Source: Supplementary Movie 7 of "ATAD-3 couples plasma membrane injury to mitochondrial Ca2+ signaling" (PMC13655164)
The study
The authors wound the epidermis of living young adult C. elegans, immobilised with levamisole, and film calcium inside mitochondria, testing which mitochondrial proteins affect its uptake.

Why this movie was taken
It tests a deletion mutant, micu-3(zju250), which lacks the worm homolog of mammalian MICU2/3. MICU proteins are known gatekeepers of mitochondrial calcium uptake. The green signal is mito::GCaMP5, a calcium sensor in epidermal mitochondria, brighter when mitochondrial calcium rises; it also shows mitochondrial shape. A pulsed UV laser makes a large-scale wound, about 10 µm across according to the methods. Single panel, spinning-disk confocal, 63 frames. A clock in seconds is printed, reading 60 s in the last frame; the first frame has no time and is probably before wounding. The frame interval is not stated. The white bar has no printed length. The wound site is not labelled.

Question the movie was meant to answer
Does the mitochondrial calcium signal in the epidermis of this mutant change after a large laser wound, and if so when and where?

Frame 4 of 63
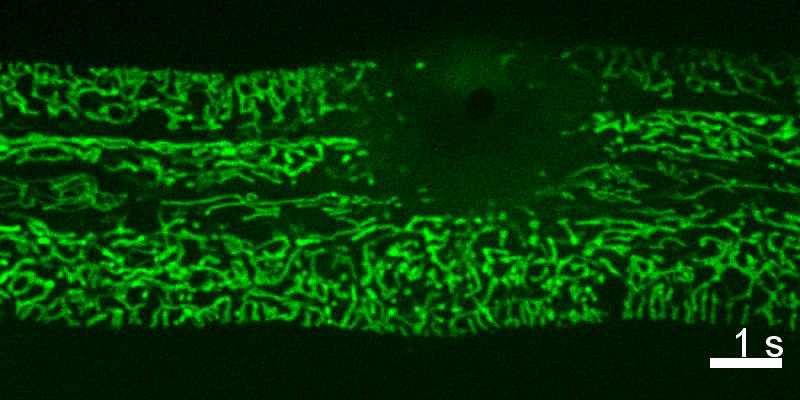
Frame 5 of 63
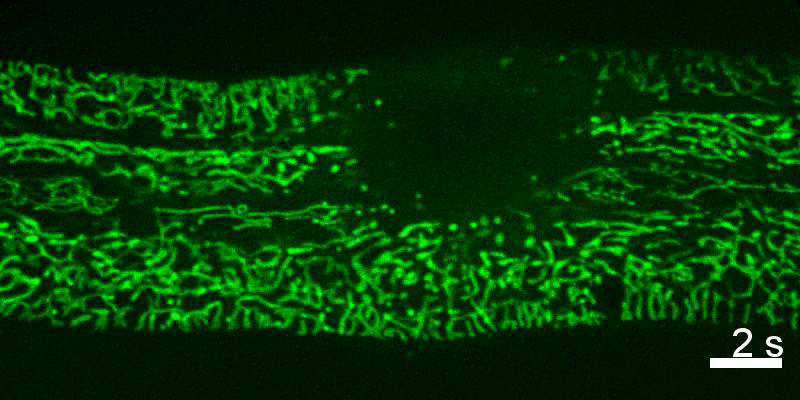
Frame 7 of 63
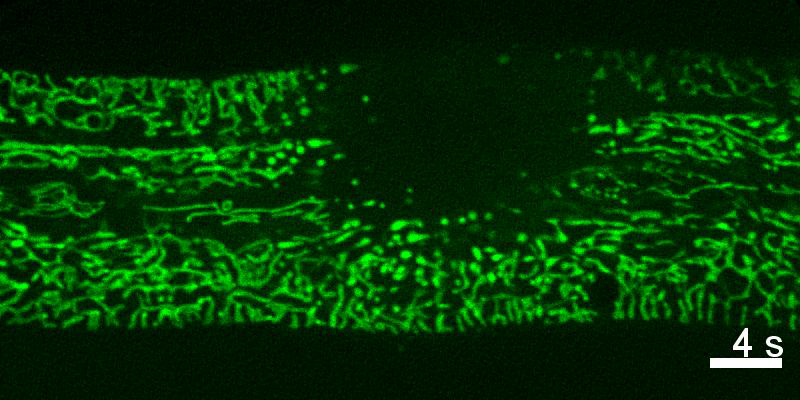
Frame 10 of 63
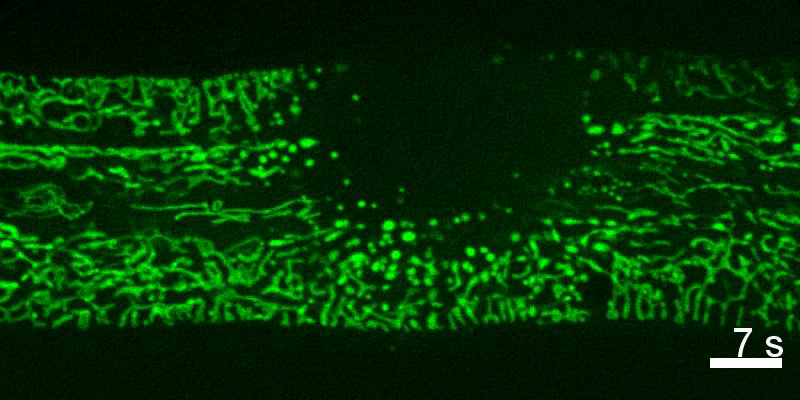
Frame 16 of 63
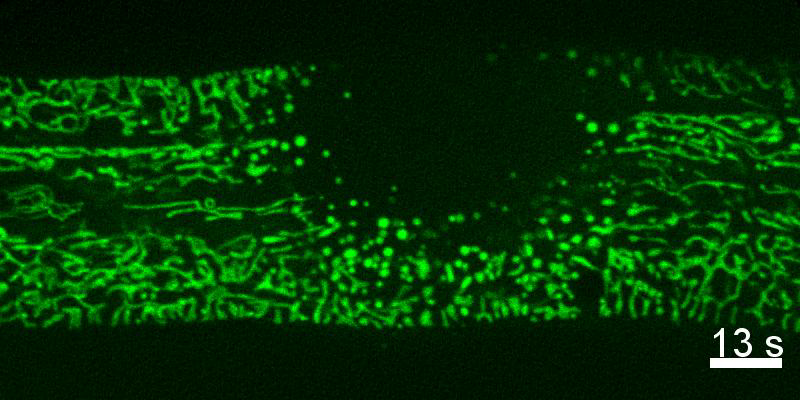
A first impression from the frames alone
No strong matrix calcium flare is evident in this mutant, unlike the several-fold near-wound flare reported in the study's other large-wound movies. From 1 s on, total signal beside the gap rises only modestly (about 14-23% at 2 s by the earlier measurement) and no bright front crosses the shared cytoplasm. According to the earlier notes, other large-wound movies in this study flare several-fold near the wound. If genotype explains the difference, losing one gatekeeper would have a larger early effect than expected from simple loss of gating, perhaps through a high resting matrix load, low membrane potential or failed MCU opening. One animal, unknown display scaling and 1 s sampling leave this open.

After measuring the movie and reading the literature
Mutant's already-bright mitochondria barely flare after wounding
In this worm mutant the skin mitochondria are already about as bright with calcium signal before injury as responding mitochondria become after it, so a large laser wound adds little; the paper itself reports and plots this.

The first reader saw that the micu-3 mutant lacks the strong mitochondrial flare of other large-wound movies. This holds in the one micu-3 movie available. Ring means peak 8-12% above rest at 1-3 s, and a strip below the gap about 15%. None of 10 columns rises by half, against 12 of 12 in MOESM6, where the same code tracks a four- to six-fold wave. Few pixels clip. A flare shorter than the 1 s interval is untested.

Mitochondria look brighter later. Below the wound this is mostly compaction, since their bright area falls by a quarter while total signal is flat. In the lower right strip it is not: area holds and total rises about 10%. A small slow rise or a focus change remains possible there. Wound-driven fragmentation in this tissue is already published.

The mutant starts high. Scaled by noise slope, its resting mean is about 81 (66 with the late slope), against 14 and 21 in MOESM6 and MOESM5; MOESM6 climbs to at least 75 after wounding. This calibration is rough, from compressed video with unknown exposure.

The paper says the same. The movie title states no induced uptake, and the text attributes it to saturation from a raised baseline. Supplementary Fig. 4 shows raised resting signal in 3 of 3 alleles, near-zero dF/F0 at 5 and 120 s, and rescue. Supplementary Fig. 3a shows the same by RNAi, with a small residual response. Removing micu-1 or mcu-1 lowers the baseline and partly restores a response, at 120 s only in mcu-1;micu-3. Yet micu-1 alone has a normal baseline and a weak response, so low baseline is not sufficient, and channel regulation may contribute.

High resting load is thus the best account (about 80%). Seen: high start, small rise. Untested: whether sensor or matrix is at its limit, and membrane potential. The reader's first suggestion is supported; low potential and failed MCU opening are not. Raised resting calcium is known in MICU1-deficient human cells, though their peak is normal. Absence of a flare is not specific: MOESM8 (atad-3 RNAi) lacks one too, with low resting signal.

One caution: the files labelled Movie 3 and Movie 4 behave as if exchanged, so MOESM6 is probably the wild type. The conclusion does not depend on this.

Verdict: real, and already reported, plotted and explained in the source paper.

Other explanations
1. Display scaling or clipping hides a flare: about 3%. Main clips little, and the paper's plots agree.
2. A flare shorter than 1 s is missed: about 5%. The MOESM6 flare lasts for minutes; paper values at 5 s are about zero; sub-second is untested.
3. No calcium stimulus delivered: about 3%. The gap opens and mitochondria round outward; signal between mitochondria rises 22 to 33 near at 1 s and 22 to 30 far by 3 s. Weak: blur contributes and no cytosolic sensor was imaged.
4. Low membrane potential or failed MCU opening: about 6%. High resting signal that falls without mcu-1 argues for an open channel at rest; potential untested.
5. More sensor rather than more calcium, alone: about 3%. It would not abolish fold change.

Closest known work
Nearest: PMC13655164, the source (opened): same allele, sensor, wound, result and proposed cause. Nothing substantial is left as new.
PMC5424885 (opened): MICU1-deficient human fibroblasts have raised resting matrix calcium; but stimulated uptake is faster with unchanged peak, so no lost response.
PMC3567112 (opened): MICU2 knockdown in mouse liver impairs uptake moderately and lowers MCU protein, a possible alternative to a full matrix; no wounding.
PMC7349584 (opened): model in which MICU1 KO rests higher than WT and MICU2 KO, a contrast to the worm MICU2/3 homolog.
PMC7044169 (opened): wounding fragments worm epidermal mitochondria within 50-70 um over minutes, mcu-1 included; likely background to the rounding here.
PMC8163986 (opened): passages returned did not address resting matrix calcium. PMC6506686 (abstract only): fly MICU1 and MICU3 mutants.

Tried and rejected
Clipping as cause (rejected). Compaction as the only source of late brightening (fits the strip below the wound; does not fit the lower right strip). Photon-transfer scaling (kept as approximate; MOESM7 and MOESM8 slopes disagree between early and late frames). Haze between mitochondria as a stimulus test (suggestive only). Left lower strip: total 0.86-0.93, but registration stopped following after about 4 s, so it neither supports nor refutes; the upper left offset also froze then.

